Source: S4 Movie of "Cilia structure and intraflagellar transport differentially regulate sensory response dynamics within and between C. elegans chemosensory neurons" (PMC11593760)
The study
The authors ask what cilia shape and intraflagellar transport each contribute to chemical responses of C. elegans sensory neurons, including AWA, an olfactory neuron that detects the odorants diacetyl and pyrazine. They also follow where the odorant receptors go.

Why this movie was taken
To look at the pyrazine receptor SRX-64 in the AWA dendrite after adding pyrazine (10^-4 dilution); a companion movie shows the diacetyl receptor ODR-10 with diacetyl. Live one-day-old adult hermaphrodite, anaesthetised with tetramisole; no mutation is named in the caption, so probably otherwise wild type. SRX-64 carries a GFP fragment at its own gene and glows where the other GFP fragment is expressed (split-GFP; shown in grey). Single panel, spinning disk confocal; labels mark cilia to the left and soma (cell body) to the right. 120 frames at 4 Hz, about 30 s, played at 20 frames per second. No printed clock or scale bar.

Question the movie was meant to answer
With pyrazine present, is there any movement of SRX-64 spots along the AWA dendrite, and if so, in which direction?

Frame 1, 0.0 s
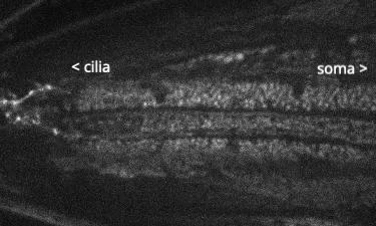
AWA is a bilateral pair of olfactory neurons. Each cell body lies near the nerve ring and sends a dendrite along the pharynx to the nose, where it ends in a branched cilium. Odorant receptors such as SRX-64, a seven-transmembrane protein, are made in the soma. From other work on C. elegans ciliated neurons, such receptors are carried in vesicles toward the cilium base, largely by dynein on minus-end-distal dendritic microtubules, and then enter the ciliary membrane. Endocytosis near the base can retrieve them. Pyrazine binding might shift this balance, so spots moving cilia-ward would suggest delivery, and soma-ward spots retrieval. The split-GFP reports the receptor's location, not its signalling.

Pyrazine is already present, and SRX-64 is concentrated at the nose: two bright, beaded processes there are probably the paired AWA cilia, each with a bright spot at its rear end that may be the cilium base. Behind them the receptor signal drops sharply, as expected if little is in transit. The broad grainy bands are most likely pharyngeal muscle background, bordering its dark lumen. A brighter beaded streak beside the pharynx could be dendrite or autofluorescent tissue. One frame cannot show whether any spot moves, and there is no pre-odour baseline.

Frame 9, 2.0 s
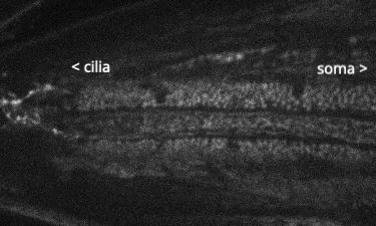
SRX-64 mostly stays where it was: over these two seconds no receptor spot runs along either dendrite toward cilia or soma. One small change stands out. A faint spot a little behind one probable cilium base fades from about 0.5 s while signal rises slightly nearer the base, a shift of about a tenth of that cilium's visible length by about 1.3 s. It then goes no farther, and some signal is back at the first place by 2.0 s. This could be a short cilia-ward hop of one vesicle, but two fixed spots changing in brightness would look the same, so it is not evidence of sustained delivery.

The probable AWA cilia keep their beaded pattern, and the bright spots at their rear ends hold position, as do the faint spots behind the other base. Receptor there is probably held in ciliary or periciliary membrane, or in local endosomes. In other C. elegans ciliated neurons, dendritic cargo moves at around 1 µm/s or faster (PMC9300729), so a bright carrier should have shifted noticeably. The beaded streak beside the pharynx also stays fixed, its identity still uncertain. Neurons and pharyngeal background dim slightly together, pointing to photobleaching rather than pyrazine-driven receptor loss.

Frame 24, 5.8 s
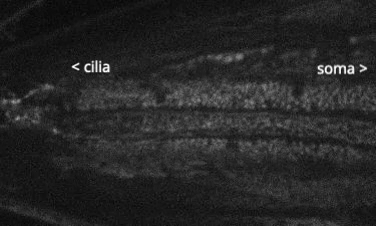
SRX-64 again shows no clear transport in the dendrites: through nearly four more seconds with pyrazine, no receptor spot can be followed along either one toward cilia or soma. The bright spots at the probable cilium bases stay in place, so the receptor visible there is most likely held in a membrane or endosomal pool rather than riding on motors. At about 1 µm/s, a carrier would have covered roughly 4 µm, enough to separate it from a stationary spot, although dim carriers could still be lost against the pharynx.

Inside one probable cilium, a compact bead midway along the shaft stretches slightly toward the tip at about 3.3–4 s and is left roughly half as bright, a faster loss than at the nearby base. Receptor probably spread a short way along the ciliary membrane there, by diffusion or intraflagellar transport, though a slight focus change is possible; it says nothing about traffic in the dendrite. The cilia and the faint spots behind them otherwise fade in place, with no matching signal appearing farther along the dendrites. The pharynx also dims, which still favours bleaching over retrieval of receptor. The beaded streak beside the pharynx keeps its spots fixed; this fits either stationary receptor or autofluorescence.

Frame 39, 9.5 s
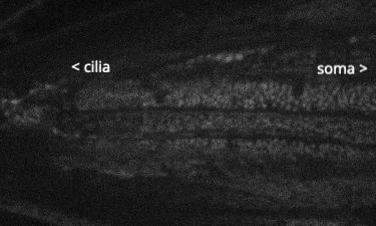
SRX-64 still shows no directed transport: over nearly four more seconds in pyrazine, no receptor spot can be followed along either dendrite. The spots at the probable cilium bases keep their places as they dim. A spot just behind one of them stands out slightly more at the end, but a faint signal was already there, so it is more likely flicker in a stationary pool than an arriving carrier. The pharynx lies still, with no pumping visible, so tissue motion is not hiding a moving vesicle.

The probable cilia lose signal and their beads become harder to separate, while pharyngeal background also fades. Bleaching, perhaps with slight defocus, explains this more simply than pyrazine-driven retrieval, which might also send spots soma-ward. The dimming matters for the question: dim carriers are now harder to detect, so the lack of movement says more about bright cargo than about sparse receptor traffic.

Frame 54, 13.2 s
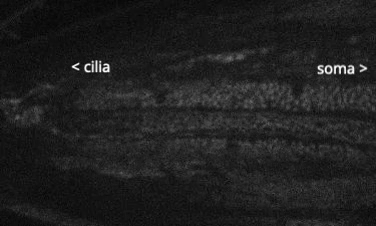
SRX-64 still shows no directed traffic. With pyrazine present for this further stretch of nearly four seconds, no receptor spot can be followed along either dendrite toward cilia or soma. The spot behind one probable cilium base that stood out at 9.5 s has faded where it was, which supports flicker in a stationary pool rather than an arriving carrier. No spot appears farther down the dendrite as it dims, so retrieval toward the soma gains no support.

The two cilia now look unlike each other. The thin process and the spots at both cilium bases are down to about a third of their starting signal, while the grainy patch at the nose, where the second process's beads lie, keeps a little over half, much like the pharyngeal muscle. The beads within that patch have faded more than the haze around them, so it is probably receptor in ciliary branches lying over tissue autofluorescence. The streak beside the pharynx also keeps its spots fixed while dimming modestly, making it a poor candidate for moving cargo. With so little receptor signal left, small carriers could easily go undetected.

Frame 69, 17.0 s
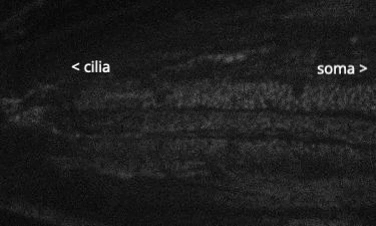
SRX-64 again shows no directed transport along the AWA dendrites: over nearly four more seconds in pyrazine, no receptor spot can be followed toward cilia or soma. The faint spots at and just behind one probable cilium base are still in their places, as expected of receptor held in a local membrane or endosomal pool. At about 1 µm/s, a carrier would have moved clear of them.

Fading is shared rather than local: the pharyngeal muscle and the thin cilium each lose roughly an eighth to a sixth of their remaining signal, and the muscle's grain flickers without any consistent direction. Because this tissue should not express the AWA reporter, its matching loss again points to bleaching, not to a pyrazine response. The streak beside the pharynx and an isolated spot nearer the soma also stay fixed, so neither behaves like moving cargo. The remaining receptor signal is close to background, so this interval adds only weak evidence against sparse or dim traffic.

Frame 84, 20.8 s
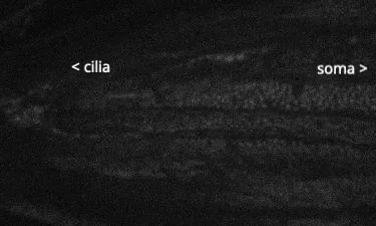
SRX-64 still shows no directed transport: no receptor spot can be followed toward cilia or soma during nearly four more seconds in pyrazine. The faint spots at and just behind one probable cilium base remain in line along what may be the first stretch of dendrite, and neither their order nor their spacing visibly changes. Having held these places since early in the movie, they are better explained by receptor in a stationary membrane or endosomal pool than by vesicles pausing briefly between motor-driven runs.

The other probable cilium is now barely distinguishable from the tissue at the nose. Pharyngeal muscle and the isolated spot nearer the soma also dim in place, so bleaching remains the simplest cause. If pyrazine drives slower receptor redistribution, over minutes for example, this recording would be too short to show it, and sparse dim carriers would now be very hard to detect.

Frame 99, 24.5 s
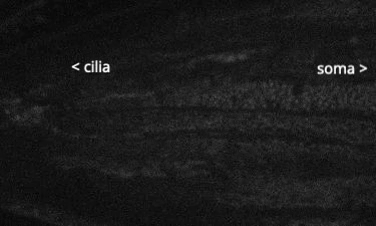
SRX-64 shows no directed transport: through nearly four more seconds in pyrazine, no receptor spot can be followed toward cilia or soma. The faint signal at and just behind one probable cilium base still occupies the same short path, though its spots now merge into a weak line. This remains compatible with receptor in a stationary membrane or endosomal pool, but the signal is too close to background to follow individual vesicles.

A thin line along the anterior pharynx stands out more and looks longer at the end, yet its own signal falls. The muscle around it is fading faster, which leaves the line exposed; no spot advances along it, so this is not a carrier's track. Its identity is open: it may be a structure of the pharynx that bleaches slowly. The streak beside the pharynx and the isolated spot nearer the soma stay fixed. Pharyngeal muscle continues to dim slightly, consistent with bleaching, so this interval adds little evidence against sparse traffic.

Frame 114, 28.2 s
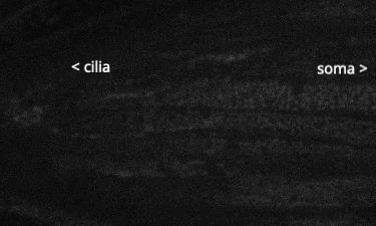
SRX-64 shows no directed transport as the recording nears its end: no receptor spot can be followed toward cilia or soma during these last few seconds in pyrazine. The weak line behind one probable cilium base breaks up again into faint spots along the same path, so their merging at 24.5 s was probably noise, and a stationary membrane or endosomal pool remains the better reading.

A second thin line, along the border of the pharyngeal lumen, is a little easier to see by the end. As with the anterior line, it is fading more slowly than the muscle beside it, and no spot advances along it, so bleaching of the surroundings explains its appearance better than receptor entering a dendrite. It lies roughly in line with the faint spots behind the cilium base, so a stretch of dendrite cannot be ruled out. The isolated spot nearer the soma has dimmed in place to somewhat over a third of its starting signal.

Across about 28 s, the movie gives no evidence of bright SRX-64 carriers running in either direction. Bleaching leaves sparse, dim traffic unresolved, and without a pre-odour baseline the stillness cannot be attributed to pyrazine.

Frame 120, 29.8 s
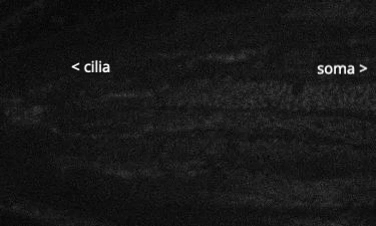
SRX-64 still shows no directed transport in the last second and a half of the recording: no receptor spot can be followed toward cilia or soma. The faint spots behind one probable cilium base stay on the same path, as expected for receptor held in a stationary membrane or endosomal pool. At about 1 µm/s a carrier would have moved only 1 to 2 µm in this time, so this interval adds little on its own.

The thin line along the pharyngeal lumen's border looks patchier in single frames but keeps nearly the same contrast with the muscle beside it, and no spot leaves either end, so its breaks are noise near the detection limit rather than moving cargo. The streak beside the pharynx and the patch at the nose each keep about a third of their starting signal, against about an eighth for the thin cilium. That slower loss favours autofluorescence for the streak and for much of the patch but does not prove it.

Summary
AWA makes the pyrazine receptor SRX-64 in its soma. Other work suggests that dendritic motors carry such receptors in vesicles toward the cilium base, and that endocytosis there can retrieve them. At 0.0 s, with pyrazine already present, SRX-64 is concentrated in two beaded processes at the nose, probably the AWA cilia. Each has a bright spot at its rear end, perhaps the cilium base, and the signal drops sharply behind it.

From 0 to about 10 s, these base spots hold their places while dimming, as expected of receptor held in membrane or local endosomes. Two small local changes occur: at about 0.5–1.3 s signal behind one base shifts slightly toward it, and at about 3.3–4 s a bead inside that cilium stretches toward the tip. By 13–17 s the thin cilium is faint, and by 20.8 s it is nearly lost in single frames. A short row of faint spots behind the other base persists to 29.8 s. The thin cilium ends at about an eighth of its starting signal and pharyngeal muscle, which should lack the reporter, at about a quarter; bleaching explains the loss better than retrieval, though slight defocus may contribute.

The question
I saw no SRX-64 spot run along the AWA dendrite toward cilia or soma, so no direction can be assigned. The only candidate is the shift behind one base at 0.5–1.3 s, about a tenth of the visible cilium's length; it is cilia-ward, but too short to tell from two fixed spots flickering. The companion movie of ODR-10 with diacetyl, at the same frame rate, shows bright spots running along the dendrite, nearly all soma-ward. Spots of similar brightness would have been seen here, at least early on. The evidence is best from 0 to about 10 s; the 17.0, 24.5 and 29.8 s frames agree but are too bleached to exclude sparse or weak carriers. The dendrites are also hard to trace beside the pharynx. Without a pre-odour or no-odour recording, the stillness cannot be attributed to pyrazine.

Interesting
1. SRX-64 looks still in pyrazine while ODR-10 travels soma-ward in diacetyl. The two receptors may be retrieved differently, or SRX-64 may simply be too scarce in the dendrite to see. Moderate confidence in the contrast, which rests on one animal each, low in the cause. Test: image both receptors with and without each odorant, beside a red AWA marker.

2. Faint spots stay in a row just behind one probable cilium base from 0.0 to 29.8 s. They could be periciliary endosomes or docked vesicles awaiting entry or retrieval. Moderate confidence that they are stationary, low in identity. Test: co-label with RAB-5, a cilium-base marker and an AWA membrane marker.

3. A thin line in the anterior pharynx and another along the lumen border become steadily easier to see, because the muscle around them fades faster; the streak beside the pharynx also outlasts the cilia. They could be autofluorescence or, less likely, slowly bleaching receptor in a neurite. Moderate confidence in the slow fading, low in identity. Test: image worms lacking one GFP fragment, alongside a red AWA marker.

